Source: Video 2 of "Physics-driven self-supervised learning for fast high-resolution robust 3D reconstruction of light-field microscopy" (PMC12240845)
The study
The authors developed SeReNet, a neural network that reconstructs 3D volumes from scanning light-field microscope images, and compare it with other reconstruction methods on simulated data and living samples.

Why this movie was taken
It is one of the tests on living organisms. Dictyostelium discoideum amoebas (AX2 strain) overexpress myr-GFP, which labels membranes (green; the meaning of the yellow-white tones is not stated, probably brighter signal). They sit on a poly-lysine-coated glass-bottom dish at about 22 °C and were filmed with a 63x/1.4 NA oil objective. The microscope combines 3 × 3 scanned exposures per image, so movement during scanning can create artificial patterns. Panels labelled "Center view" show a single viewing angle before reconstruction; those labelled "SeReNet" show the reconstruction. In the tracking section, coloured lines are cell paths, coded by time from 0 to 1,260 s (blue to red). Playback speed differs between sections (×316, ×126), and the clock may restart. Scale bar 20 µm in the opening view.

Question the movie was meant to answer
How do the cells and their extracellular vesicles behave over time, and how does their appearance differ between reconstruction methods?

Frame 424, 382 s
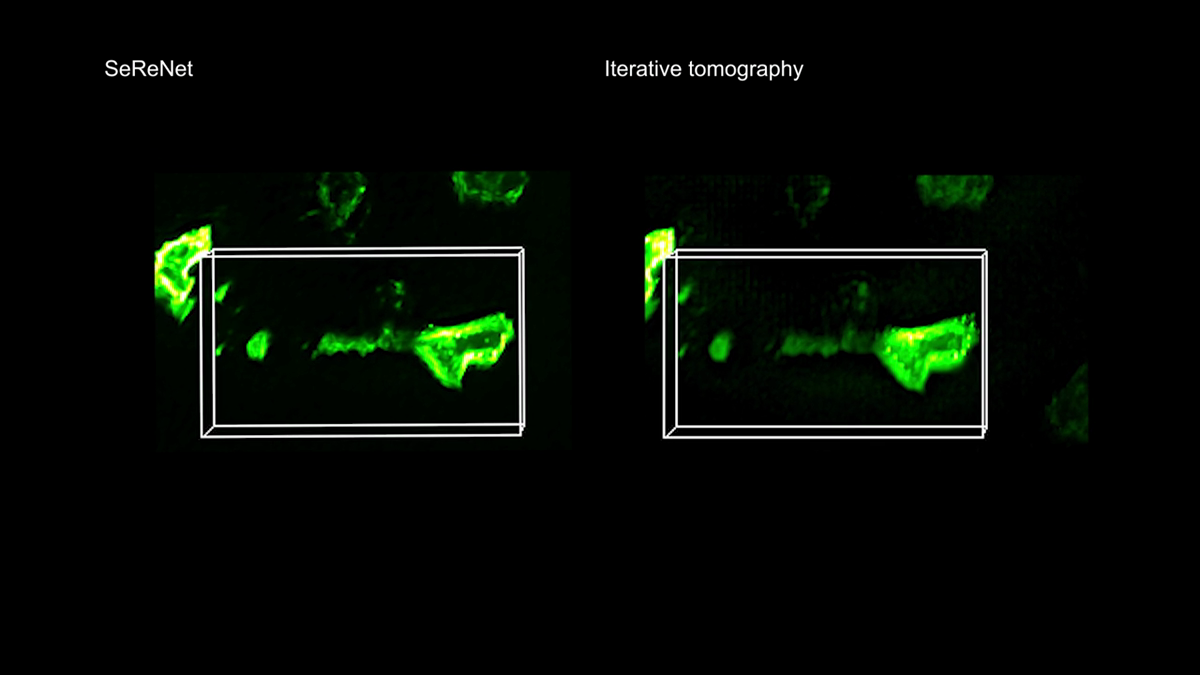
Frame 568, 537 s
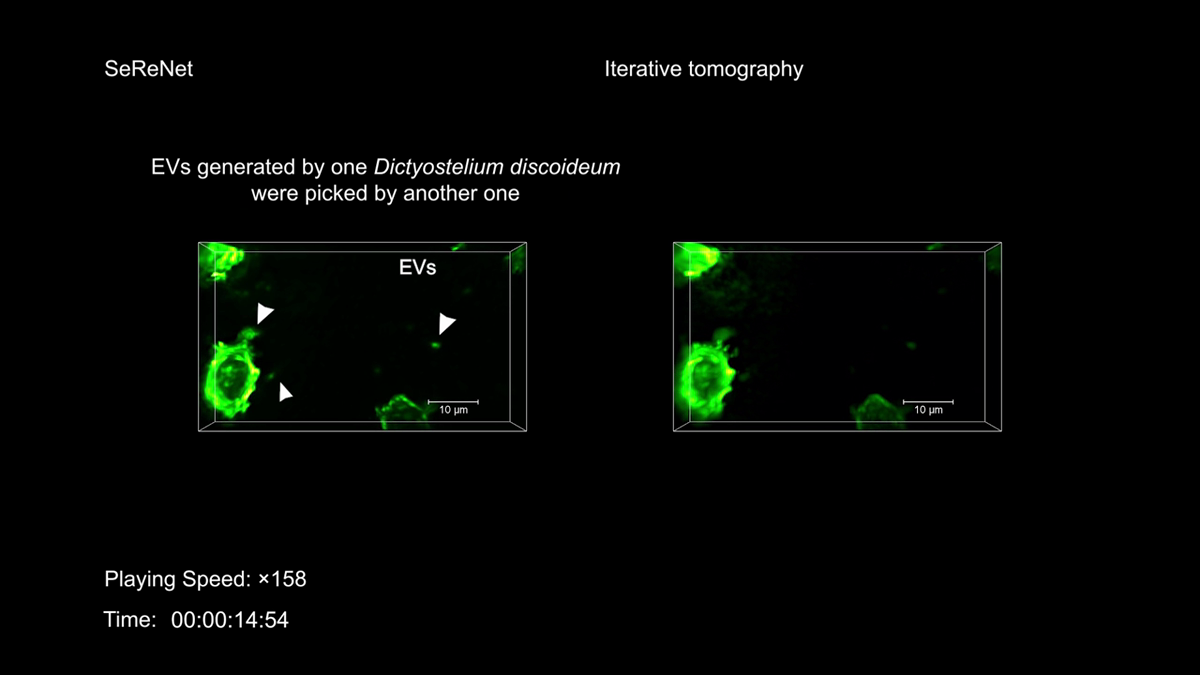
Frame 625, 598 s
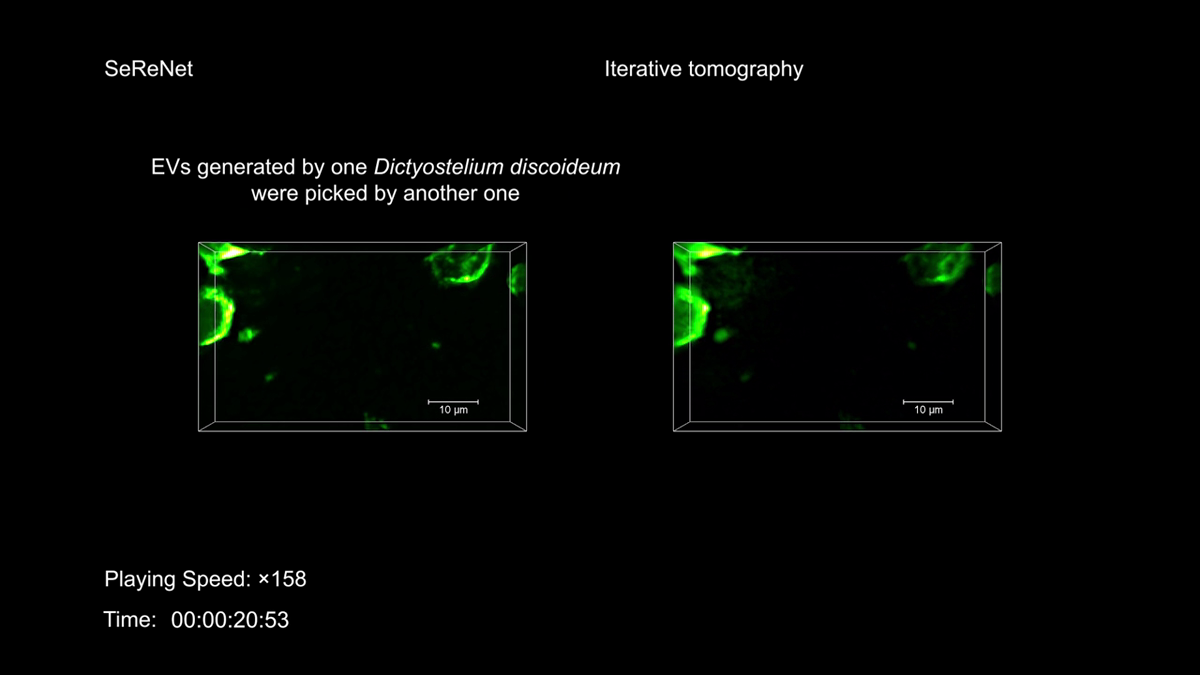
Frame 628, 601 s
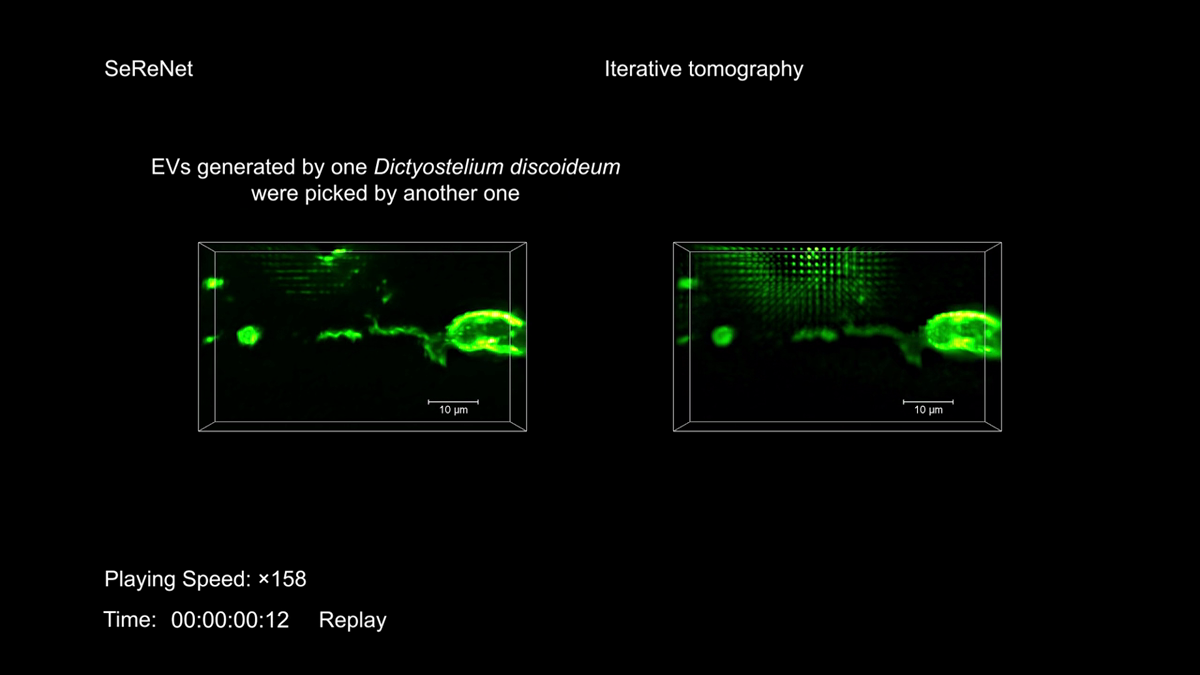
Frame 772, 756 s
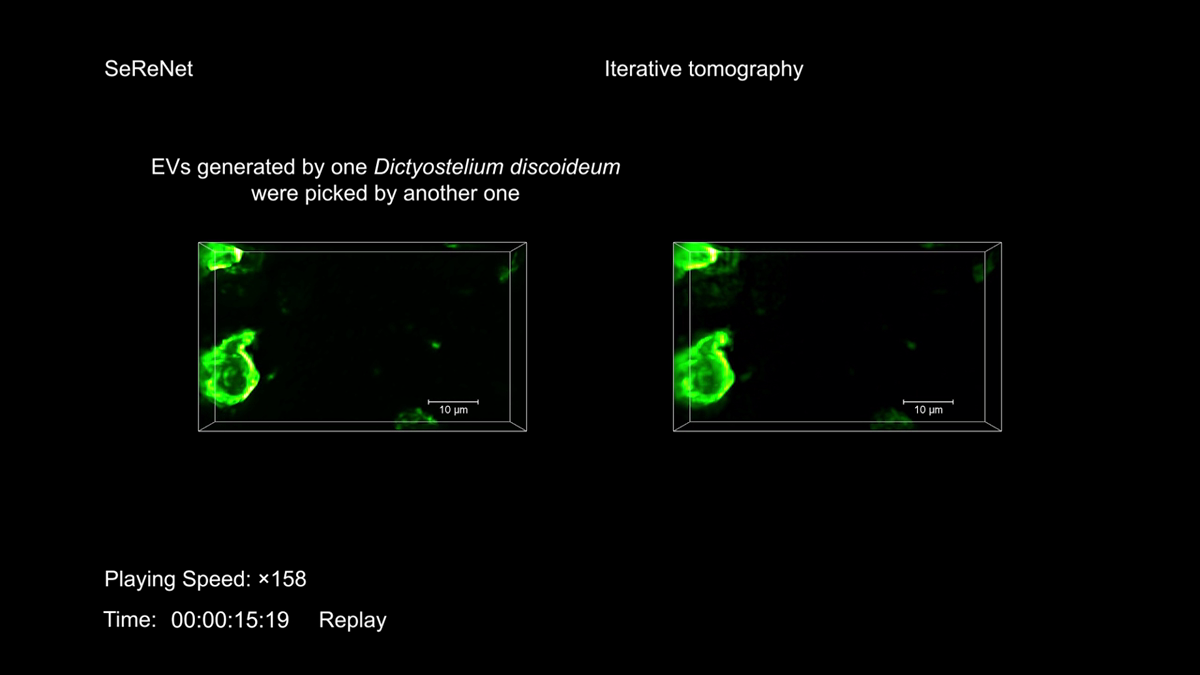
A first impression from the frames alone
A triangular membrane sheet behind the cell becomes the most durable small dot of the trail. At 0:12 a small triangular sheet hangs at the base of the strand. At 0:50 a compact bright dot lies at essentially the same position, slightly off the line of the other dots, and it is still there at 20:53 after most neighbouring dots have gone. This suggests that a flat adhesive patch, rather than a bead on a tube, collapsed into a long-lived particle. Inference: its durability may reflect an adhesion site left with the membrane, making it a different class of remnant from pearled fibre beads.

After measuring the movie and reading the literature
Torn membrane web shrinks into lasting dot
As an amoeba crawls off, a small triangular web at a fork in its trailing strand shrinks in place within a minute into one dot that outlasts the other four remnants of that strand, but a thin-strand bead from another cell lasts as well, so one dot does not make a special class.

What cannot be tested comes first: the movie has one membrane label and projected views, so whether an adhesion site was left behind, and whether cells truly touched a particle, cannot be decided. The finding is one event.

When a crawling Dictyostelium cell pulls away, its rear draws out a strand of membrane that breaks into dots. The first reader picked out one dot that began as a triangular sheet and proposed a separate, adhesion-based kind of remnant.

The observation holds. Interleaving first pass and replay gives images at 0:06 to 0:50 in which the web shrinks where it stands. Its area falls from 221 to 85 pixels between 0:25 and 1:03 and then stays constant. Iterative tomography shows the same, from the same raw data. The dot stays within a pixel to the end. It is the only one of five followed remnants of its strand in the box to last. The web is the fork where strand, cell tether and a short stub meet.

The proposed class does not follow. Of eleven followed particles three last: this dot, an older ring and a thin-strand bead of a second cell, with nearly the same final brightness as the dot. The strand's other broad remnant, which rounded into a ring, is lost. By origin that is one of two broad remnants against one of eight thin beads, in the reader's direction but easily chance. Coverage by cells separates them better: in sampled images the three that last were covered 0, 0 and 1 times, and seven of eight lost ones 2 to 24 times.

Several measurements go against this reading too. Four particles survived being covered at about 4 min, so covering does not always remove them. The dot survived a cell edge at 12:06-12:49 that the mask missed. A thin bead seems to have been shifted about 3 µm under a cell while this dot stayed put. That fits firm attachment, but any membrane may stick to poly-lysine.

The paper says that vesicles come from retraction fibres and arrows this dot, without discussing the web or lifetimes in what I read. Fibre junctions are known migrasome sites, and a bulbous fibre structure rounding into a ring is reported in Dictyostelium. What remains new is a single triangular web followed into a lasting dot.

Most likely, membrane at a fibre junction rounds up in place after the tether parts, then lasts because cells seldom cover it. The first step is seen; the cause of survival is inferred.

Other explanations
1. Adhesive-patch class (first reader). For: 1 of 5 remnants of its strand to last; immobile; survived an edge contact and one flagged covering; a thin bead at (374,355) seems shifted about 16 px (3.1 µm) to (376,371) under a cell (identity while hidden is inferred). Against: thin bead (272,376) equally durable; the strand's other broad remnant lost; no adhesion marker. 0.1.
2. Size: a brighter start keeps a remnant visible longer. For: sheet dot about 13,900 against 3,000-7,600 for b1-b3; b3 faded gradually. Against: the brighter patch ring (about 30,000) was lost. Partial cause, 0.25, not exclusive.
3. Reconstruction or motion artefact: same shapes in both panels and a fixed dot for 20 min. Below 0.03; the 0:12 shape, next to a moving cell, is the least secure.
4. Web retracts and the dot arrives along the strand: every kept image from 0:25 shows narrowing on the spot. Below 0.05. Part of the web may still return to the cell: displayed signal falls 45% from 0:25 to 1:03, with the tether inside the measuring box.

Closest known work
Nearest, PMC12887596 (opened): Dictyostelium migrasomes; stationary vesicles at trail ends and a bulbous structure on a fibre becoming a ring. Same: organism, broad fibre remnant rounding up. Left as new: only the triangular web at a fork becoming a dot, followed for 20 min, once.
PMC7617726 (opened, passages): three-way tube junctions are the preferred migrasome site; broken fibres pearl into beads. Same geometry, other cells.
PMC5674152 (opened, passages): integrin holds migrasomes where they form; focal-adhesion markers absent. Mammalian cells; Dictyostelium lacks integrins (PMC9197732, abstract; opened for a keyword search in a check, nothing on membrane left behind).
PMC11900186 and PMC10397319 (abstracts only): migrasomes start at tubular junctions or branch points.

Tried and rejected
The automatic peak list picked up box lines and the scale bar; only 11 named particles were kept. Iterative-panel regions in a check (wrong place) and a check (offset 480 px, edge of search range) are replaced by; its value at frame 745 is raised by an adjacent cell and is not used. Contact flags in a check merged neighbours; the mask in a check removes fixed lines but still misses an edge contact seen by eye. My first draft called durability 'not confirmed'; the count shows it holds for the dot's own strand, so that was corrected. The particle at (209,337) lies on the box frame and was left out. Other webs could not be judged in the unreconstructed view or under the track lines.

